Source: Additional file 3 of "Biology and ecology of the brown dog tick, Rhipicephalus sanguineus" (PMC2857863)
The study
A review of how this three-host tick lives on and off the dog, covering attachment, feeding, mating, egg laying, moulting and the possible effects of climate. Engorged larvae and nymphs drop off the host, hide, and moult to the next stage, leaving the old cuticle (exuvia) behind. The review illustrates moulting with the author's own short videos.

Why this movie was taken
It illustrates the moulting section. It is a colour close-up, in a single view, of one female that has not yet emerged from her nymphal exuvia. There is no stain, fluorescent marker or experimental treatment; colours are natural. White rounded material is already present in the first frame. The pale fibres around the tick are not identified by the paper. No clock or scale bar is visible, and the frame interval, playback speed and magnification are not stated. Many frames are duplicates (about 471 distinct of 1411).

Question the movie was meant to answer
What can be seen happening at the tick's body during this stage of the moult, before she emerges?

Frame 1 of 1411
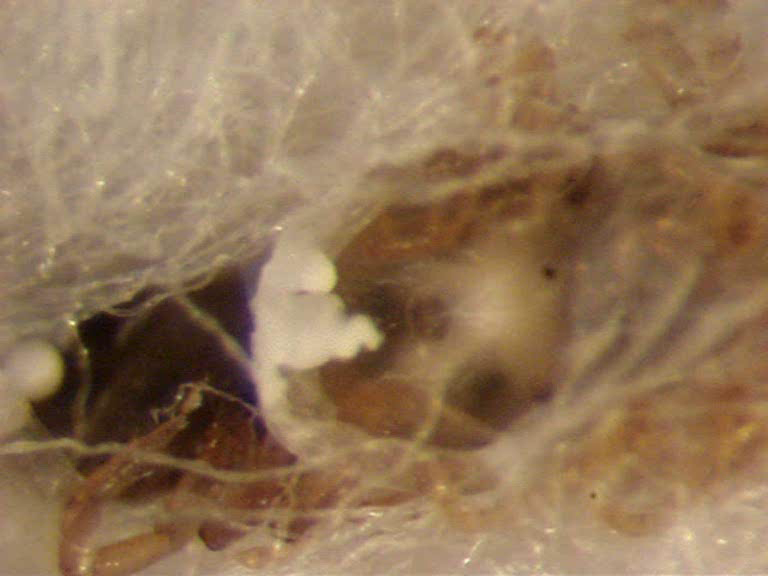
The animal is a female brown dog tick that has completed her nymphal blood meal and is still enclosed in the old nymphal cuticle. In ticks generally, the epidermis detaches from the old cuticle (apolysis) and secretes a new one beneath it. Moulting fluid partly digests the old layer, and the adult later splits what remains and leaves it as the exuvia. Meanwhile the midgut keeps digesting stored blood. Tick Malpighian tubules pass nitrogenous waste, mostly guanine, to the rectal sac, and it leaves through the anus as white material. The movie asks what this body does before emergence, with only natural colour and translucency for contrast.

Here the old cuticle still encloses her: a translucent, brownish wall surrounds a cavity with darker and paler areas that I cannot assign to organs. Opaque white material lines one curved end and bulges inward as smooth, rounded lobes, as a soft paste or thick fluid would against a confining wall. It is probably guanine-rich excreta already released into the space between old and new cuticles, although waste still inside the gut cannot be excluded from one frame. Brown, jointed leg segments lie beside the body; whether they are empty nymphal sleeves is unclear. A single frame cannot show whether she is moving or excreting now.

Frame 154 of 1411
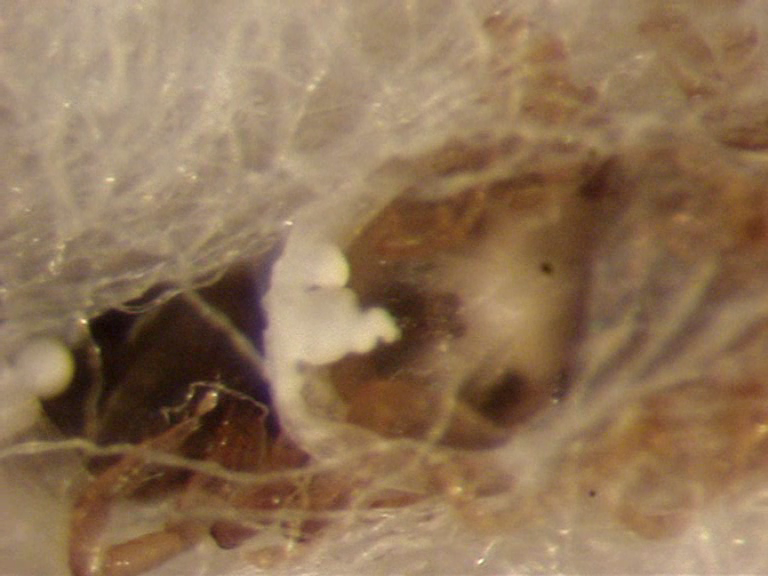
The female's body is probably moving slightly inside the old cuticle. Just beyond the knobbed white tip, a small rounded structure with two darker halves first darkens against the pale centre, then pales within a few frames around frame 75, while the cavity wall and outside legs only drift with the view. The lower dark patch also becomes more compact at the start, but the whole scene sharpens then, so that part may be focus.

Two explanations fit the darkening and paling. The adult may be flexing, tilting this part of her body toward or away from the wall, or her midgut caeca may be contracting and shifting dark blood residues behind a translucent surface. Muscular midgut contractions are known in ticks, but no gut branch is resolved here. The paired halves resemble the two valves of a tick anus, although shape alone cannot prove this.

The white mass keeps essentially the same lobes and knobbed tip, so no new excretion is visible. This fits waste released earlier, but does not settle whether it lies inside or outside the gut. The jointed legs do not bend, which is compatible with empty nymphal sleeves or with resting limbs. The old cuticle shows no new split.

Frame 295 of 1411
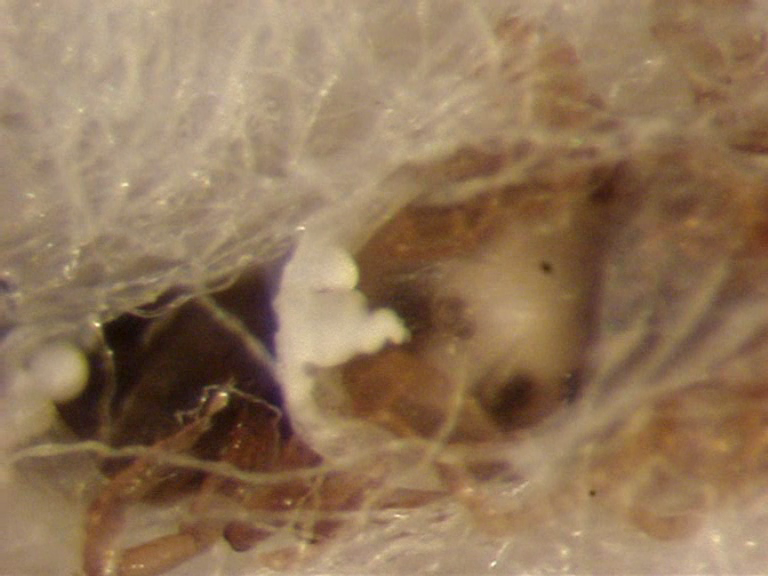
The contents of the female's body keep shifting inside the old cuticle, which supports real internal movement over a single focus change. From about frame 220 the brown lobe below the white mass rises gradually toward it and becomes better defined, while the lower dark patch barely changes. The dark area beyond the knobbed tip pales and shrinks, leaving the small two-part structure outlined against the pale centre. The cavity wall and nearby legs only drift together with the view.

Slow midgut contractions moving dark blood residues between caeca would probably look like the paling, but a small turn of the whole adult could too. The rising lobe could equally be a folded limb or a body fold, and no organ is resolved.

The white mass keeps its shape and its place against the wall while its surroundings change. This mildly favours excreta lying outside the moving organs, though stiff material in a quiet rectal sac could also stay put. No fresh white material appears, none of the outside legs bends, and the exuvia shows no new split, so emergence has not visibly begun.

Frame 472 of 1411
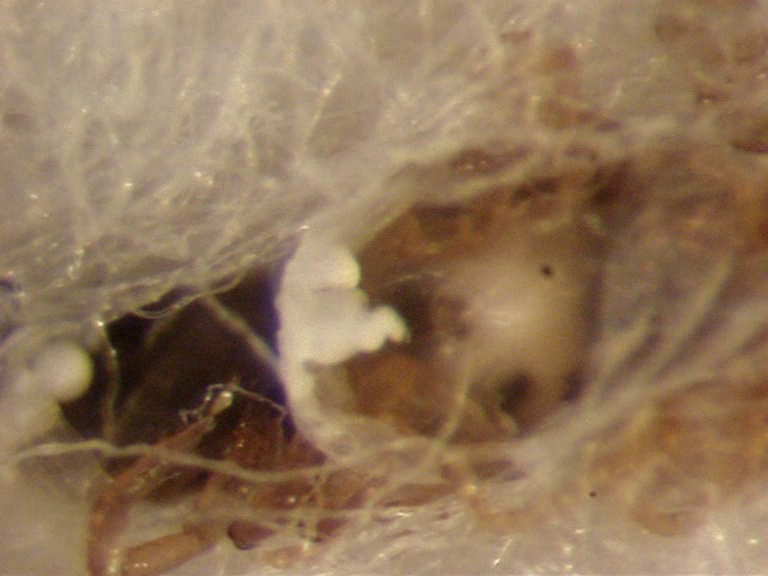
The female is probably moving a leg inside the old cuticle. The brown lobe below the white mass first sits raised against it, then drops and lies lengthwise along the lower wall as an elongated, limb-like shape whose pale end partly covers the lower dark patch. It holds there, then its near part rises again while the pale end swings down toward the wall, uncovering much of the patch. This tilting of one coherent piece fits a limb bending better than blood moving through a gut caecum, so my earlier preference for midgut contractions now looks weak for this region. Part of that dark patch is probably shaded space around the limb.

Muscles attached to the new cuticle probably drive this, implying that the limb is already free of its nymphal sleeve. The brown band along the upper wall also becomes more scalloped, perhaps another limb shifting.

The white mass stays put, consistent with excreta stuck to the wall. The outside legs stay still, as empty sleeves would, and no new split appears.

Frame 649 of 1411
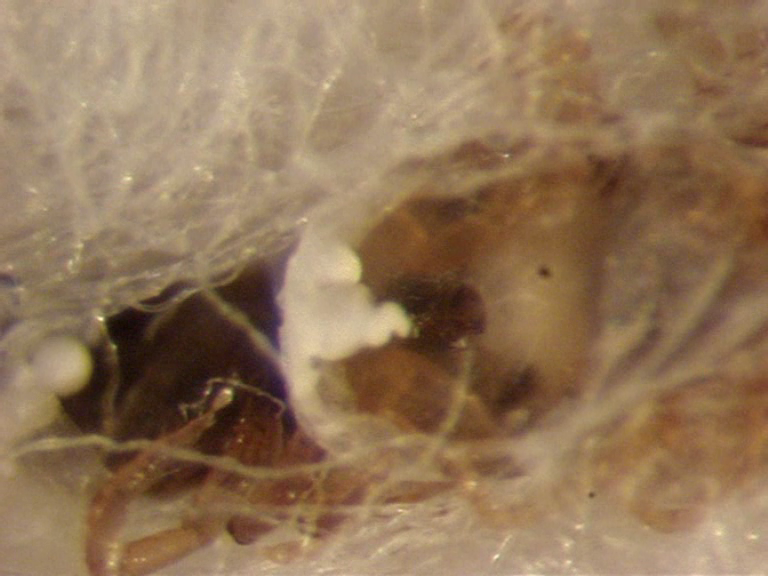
The female's body shifts again inside the old cuticle, in several steps. The band along the upper wall jumps first, around frames 490 to 508, and resolves into plump, rounded lobes. The small two-part structure beyond the knobbed white tip then darkens and enlarges over roughly the next hundred frames into a dark red-brown body with a rounded edge against the pale centre, and holds. Over the same stretch the pale centre loses its bright middle and the lower lobe changes shape, extending along the wall. The pale end of the lower limb-like piece shifts last, near frame 613.

This order suggests a quick movement of folded limbs followed by a slower change in the body between them. Body-wall muscles could produce the slow part by redistributing haemolymph and pushing this region outward. The dark body could also be a midgut caecum filling with blood residues, or a darker body part turned toward the wall.

The white mass gains no new lobe, so I see no fresh excretion. The outside legs stay still and no split opens, so this movement has not led to emergence.

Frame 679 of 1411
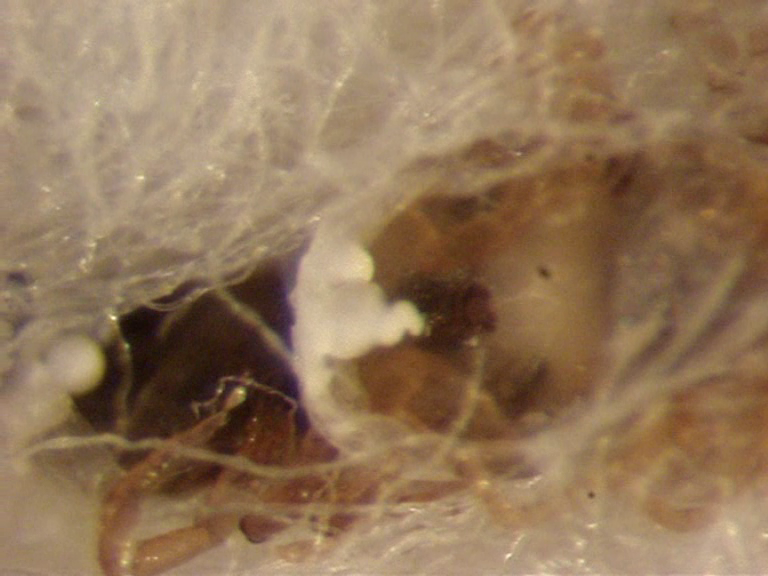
The female mostly holds her position inside the old cuticle, but she is not completely still. The dark red-brown body beyond the white tip, the rounded lobes along the upper wall and the lower lobe keep their arrangement. Around frames 660 to 670 the pale end of the lower limb-like piece slips slightly, and the dark patch beside it narrows and becomes streaked. The cuticle wall, the upper lobes and the empty-looking legs outside do not share this change, so it is probably a small limb adjustment.

Her movements therefore seem to come as large episodes separated by near-rest with small adjustments, which would suit intermittent muscle effort by the enclosed adult. Slow gut contractions can also pause, so this stretch does not identify the dark body. Without a reliable frame interval, the length of the pause is unknown.

The white mass keeps its lobes and knobbed tip, with no sign of fresh excretion, and no split opens in the exuvia.

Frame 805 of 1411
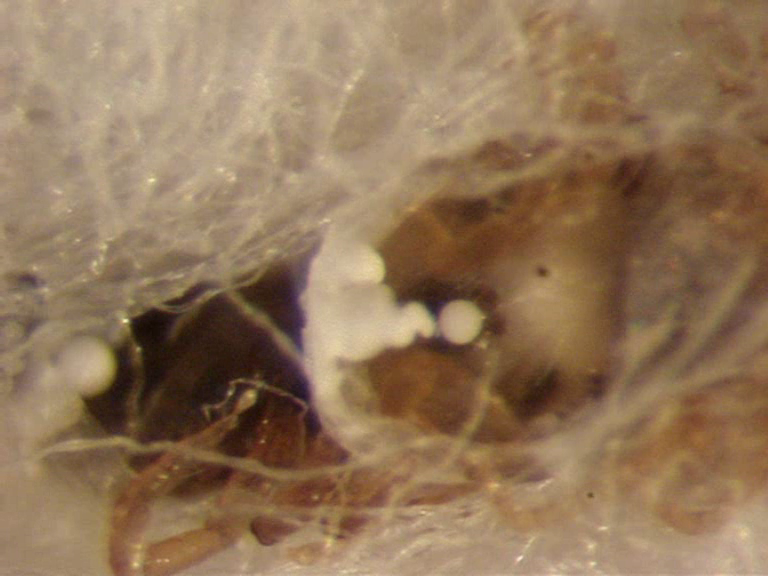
The female has almost certainly just excreted. Between frames 682 and 688 a smooth white droplet swells in the gap between the knobbed white tip and the dark red-brown body. It is first seen at about two-thirds of its final width, and by the next image it is full-sized. Its edge at the dark body stays fixed while its far edge advances to the older white tip, so the waste is issuing from the dark body's side. Hindgut and body-wall muscles probably squeezed guanine-rich waste from the rectal sac through an anus at or in that dark body. The earlier flexing may have brought this region into position, but that is a guess.

The droplet then shrinks steadily by about a sixth in diameter, roughly two-fifths of its volume if it is a sphere, and a narrow gap opens beside the older tip. Its wet glint disappears abruptly near frame 781, and the shrinkage slows soon afterwards. Evaporation in an air-filled space would do this, with the liquid surface sinking among packed solids once they touch. It stays rounded, so it has not merged with the older mass.

This strengthens the reading that the white mass is excreta outside the gut, with its lobes built from earlier droplets, and makes my midgut-caecum reading of the dark body less likely. The exuvia shows no new split, so she voids waste before emerging.

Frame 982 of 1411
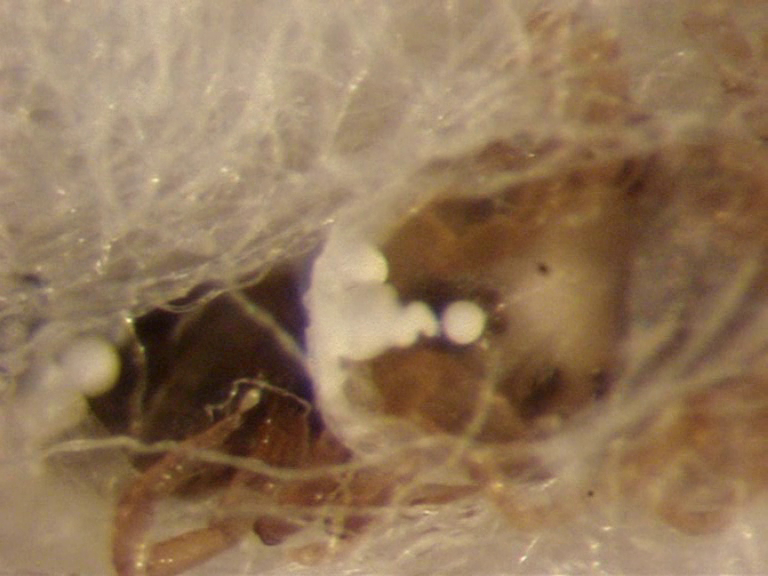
The female rests after voiding and does not excrete again in this stretch. The folded limb-like lobes, the lower dark patch and the old cuticle keep the same arrangement. The middle of her pale body creeps very slightly toward the white mass, by a small fraction of the droplet's width, too little to call a limb movement or a push. With the earlier pause, this fits brief bouts of muscle effort separated by near-rest, probably while the rectal sac refills or she recovers, though the movie cannot show which.

The droplet whitens between about frames 805 and 860, while the knobbed tip beside it keeps its brightness and the droplet's width hardly changes. Whitening without further shrinkage is what a drying paste should do once its solid particles are packed and air replaces water between them, so the droplet has probably begun to set. It stays round and separate from the knobbed tip, and its failure to slump or dissolve argues against a fluid-filled space there. The exuvia shows no new split, and the outside legs stay still.

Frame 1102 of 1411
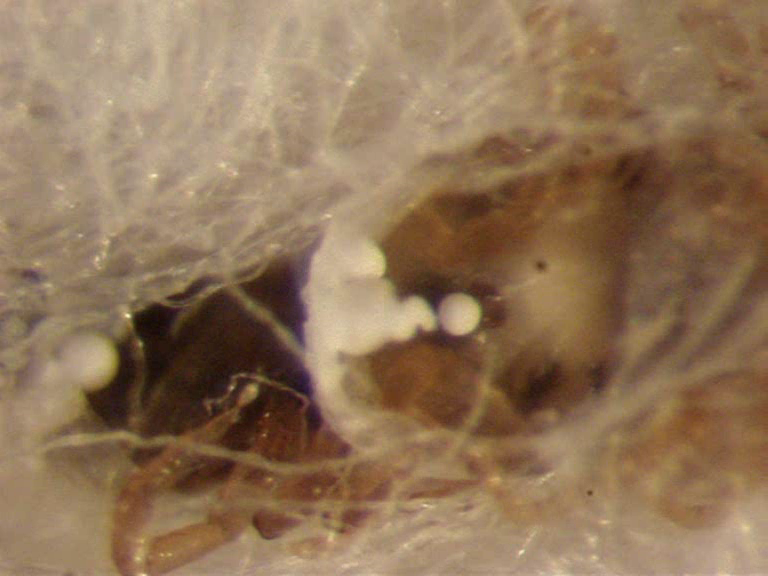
The female voids nothing more, but the region around her dark body is not fully still. Between frames 1003 and 1012 the droplet is displaced toward the dark body by about a tenth of its own width, swings back and settles slightly off its old place, while the knobbed tip beside it does not move. Over roughly the next seventy frames the dark body and the adjoining pale midline of her body shift by a similar small distance. The folded limb-like lobes, the cuticle wall and the outside legs share only the drift of the view. A slight body-wall movement near the anus would explain the later shift. Whether that movement nudged the droplet, or the droplet slipped by itself while drying, is unclear, because the droplet moves first.

The droplet therefore was not firmly glued to the older tip. It stays round and keeps its size through the displacement, as a ball that has at least partly set would. Its surface also darkens a little, probably because it turned. Balls that hold their shape could stack into a lobed mass like the older one, but only one deposition has been seen. The exuvia shows no new split, and no limb visibly flexes.

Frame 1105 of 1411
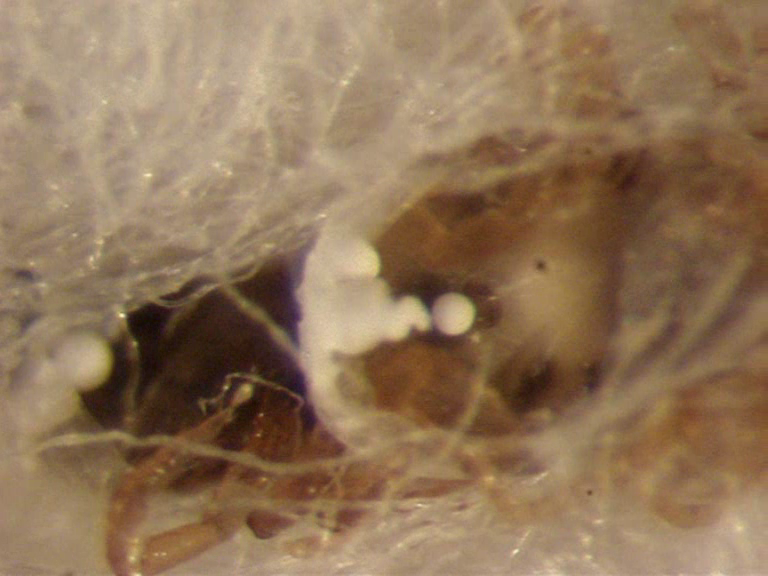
The female stays at rest: over these few frames she neither bends a limb nor voids more waste. Her dark body, the limb-like lobes and the pale centre shift together with the old cuticle, the empty-looking legs and the surrounding fibres, so the whole preparation moved slightly under the lens. A push by the tick from within should have displaced her parts relative to the cuticle wall, and I see no such displacement.

The droplet keeps its round shape and its narrow separation from the knobbed tip through this small jolt. That fits waste that is at least partly set and held in place, but it does not show how firm the droplet is. The interval is too short to say anything more about drying or about when she might void again. The exuvia shows no new split.

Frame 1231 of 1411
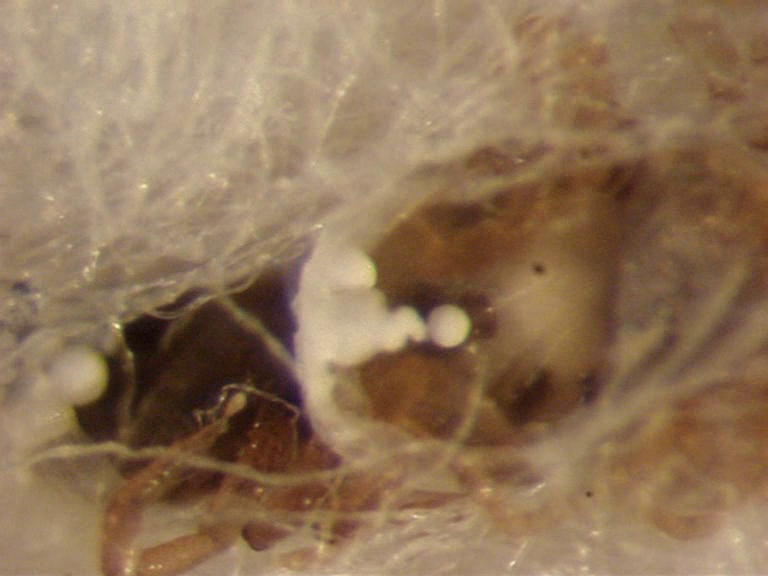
The female remains at rest and voids nothing more. Her dark body, limb-like lobes and pale centre keep their arrangement and move only with the old cuticle and the outside legs, so I see no limb flexing or hindgut expulsion. One visible voiding followed by this long quiet stretch suggests waste leaves in separate pulses, probably when hindgut and body-wall muscles contract, rather than in a steady flow. A single event cannot establish a rhythm, and the unknown frame rate prevents timing the rest.

The droplet keeps its size, roundness and narrow gap from the knobbed tip, so it is neither spreading nor fusing with older waste. This fits a guanine-rich paste that has set, although surface tension alone could keep a small wet droplet round, so its shape does not prove that it has hardened. The exuvia shows no new split, and emergence has not visibly begun.

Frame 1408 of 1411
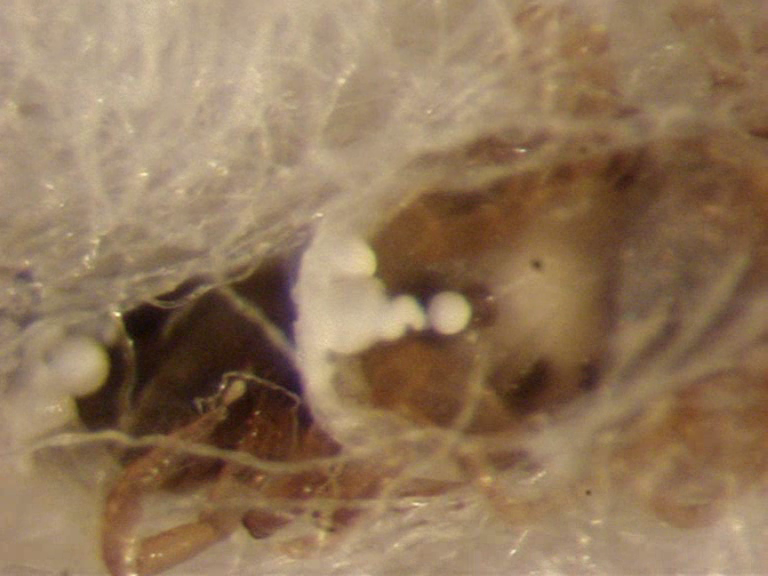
The female is still at rest inside the nymphal cuticle, without voiding again. Her dark body, limb-like lobes and pale centre shift only together with the cuticle wall and the outside legs, so neither limb flexing nor hindgut expulsion is visible. The droplet keeps its size, roundness and narrow gap from the knobbed tip, giving no new evidence of drying or setting.

So far she has flexed inside the exuvia, voided one discrete white droplet and then stayed nearly quiet apart from a slight shift near the dark body. This shows that waste can leave the body before emergence, probably because the rectal sac and hindgut already work while the old cuticle still encloses her. Guanine remains an inference from other tick work; it has been detected spectroscopically in the faeces of this species (PMC10825978). A similar white ball lies outside the cavity near the legs; it may be older excreta, but its source is unseen. No split has opened, so emergence has not visibly begun.

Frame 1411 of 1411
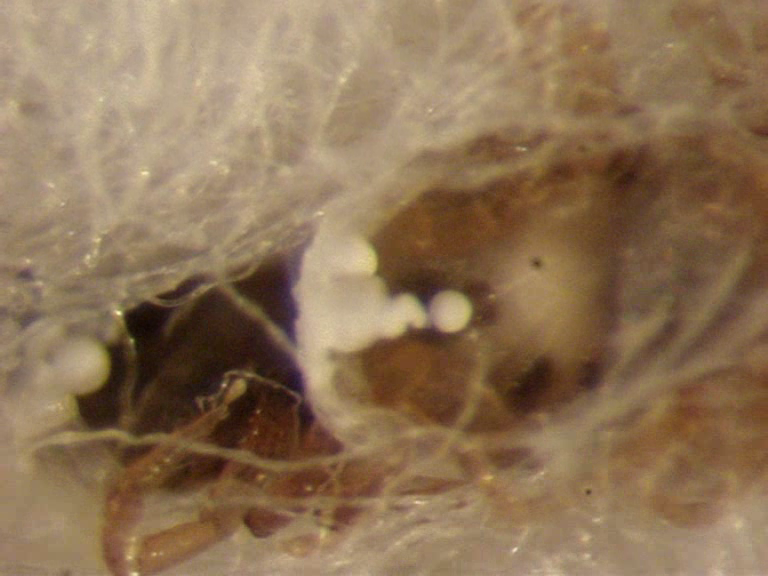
The female starts to move again in these last frames. One of the folded limb-like lobes along the upper wall shifts abruptly: the dark gap above it largely fills in, and a new crease appears along it, as a bending or sliding limb would give. The knobbed tip, the droplet, the dark body, the lower limb and the empty-looking legs outside do not shift with it, so this is not movement of the whole view. Muscles of the new adult limb probably drive it, which ends the long rest after voiding. Only the final image shows the change, so its full course and whether it is sustained are unknown.

The droplet stays round, between the knobbed tip and the dark body, and no fresh waste appears. The exuvia shows no split. The movie therefore ends with an enclosed tick that has voided at least once and is shifting a limb again, and it leaves open whether this leads to another voiding, to emergence or simply back to rest.

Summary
A female brown dog tick, her nymphal blood meal finished, lies within her old cuticle. In ticks generally, a new cuticle forms beneath the old one while blood digestion continues; Malpighian tubules carry nitrogenous waste, mostly guanine, to the rectal sac for voiding through the anus. There is no clock, so times are frame numbers.

At frame 1, lobed white material already lines one end of the exuvia. Through about frame 649 she probably flexes her body and folded legs: a limb-like lobe rises, drops around frames 328–340 and swings back around 409–430, the upper lobes jump around 490–508, and a small two-part structure then enlarges into a dark red-brown body. After only a small limb adjustment near frame 665, a white droplet swells from the side of that dark body between frames 682 and 688, almost certainly freshly voided waste, probably expelled by hindgut and body-wall muscles. By frame 805 it has lost about a sixth of its diameter and its wet glint; by about 860 it has whitened without shrinking much more. She then stays nearly quiet, apart from a slight shift of the droplet and dark-body region around frames 1003–1081. In the last image an upper limb moves again. There is no second voiding and no split in the exuvia.

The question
The movie answers partly. Its clearest event is excretion before emergence: the gap beside the knobbed white tip is empty through frame 682, holds a part-grown droplet at 685 and a full-sized one at 688, and the droplet persists to frame 1411. The droplet's edge at the dark body stays fixed as it swells, which places the anus at or in that body. The female also moves inside the exuvia before voiding, and one limb shifts again at frame 1411. The excretory reading is strong, because the droplet is new, discrete and grows from her body's side. The anus itself is not clearly resolved, and guanine is inferred, although it is found in the faeces of this species (PMC10825978). Cuticle splitting and emergence are not shown, and event durations cannot be measured.

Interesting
First, the older mass has rounded lobes, some near the droplet's size, and the new droplet lines up with its knobbed tip. In the same paper's movie of moulting nymphs, several exuviae hold clusters of separate white balls. She may void repeated small pulses from a nearly fixed anal position. Fairly sure; longer clocked filming could count pulses and compare droplet volumes.

Second, the droplet shrinks, loses its glint abruptly, then whitens at nearly constant size, instead of dissolving or spreading. This suggests that this part of the exuvial space holds air and that pasty waste packs and sets soon after voiding, perhaps keeping it from fouling the new cuticle. Fairly sure about air and drying, unsure about the benefit. Filming at controlled humidities, weighing droplets before and after drying, and assaying guanine would test this.

Third, probable flexing and enlargement of the dark body precede the voiding, and near-quiet follows. Movement may raise body pressure and push the anal region outward, or the order may be chance. Low confidence from one event; filming many pharate females while tracking limb and body-wall movement would show whether flexing reliably precedes voiding.

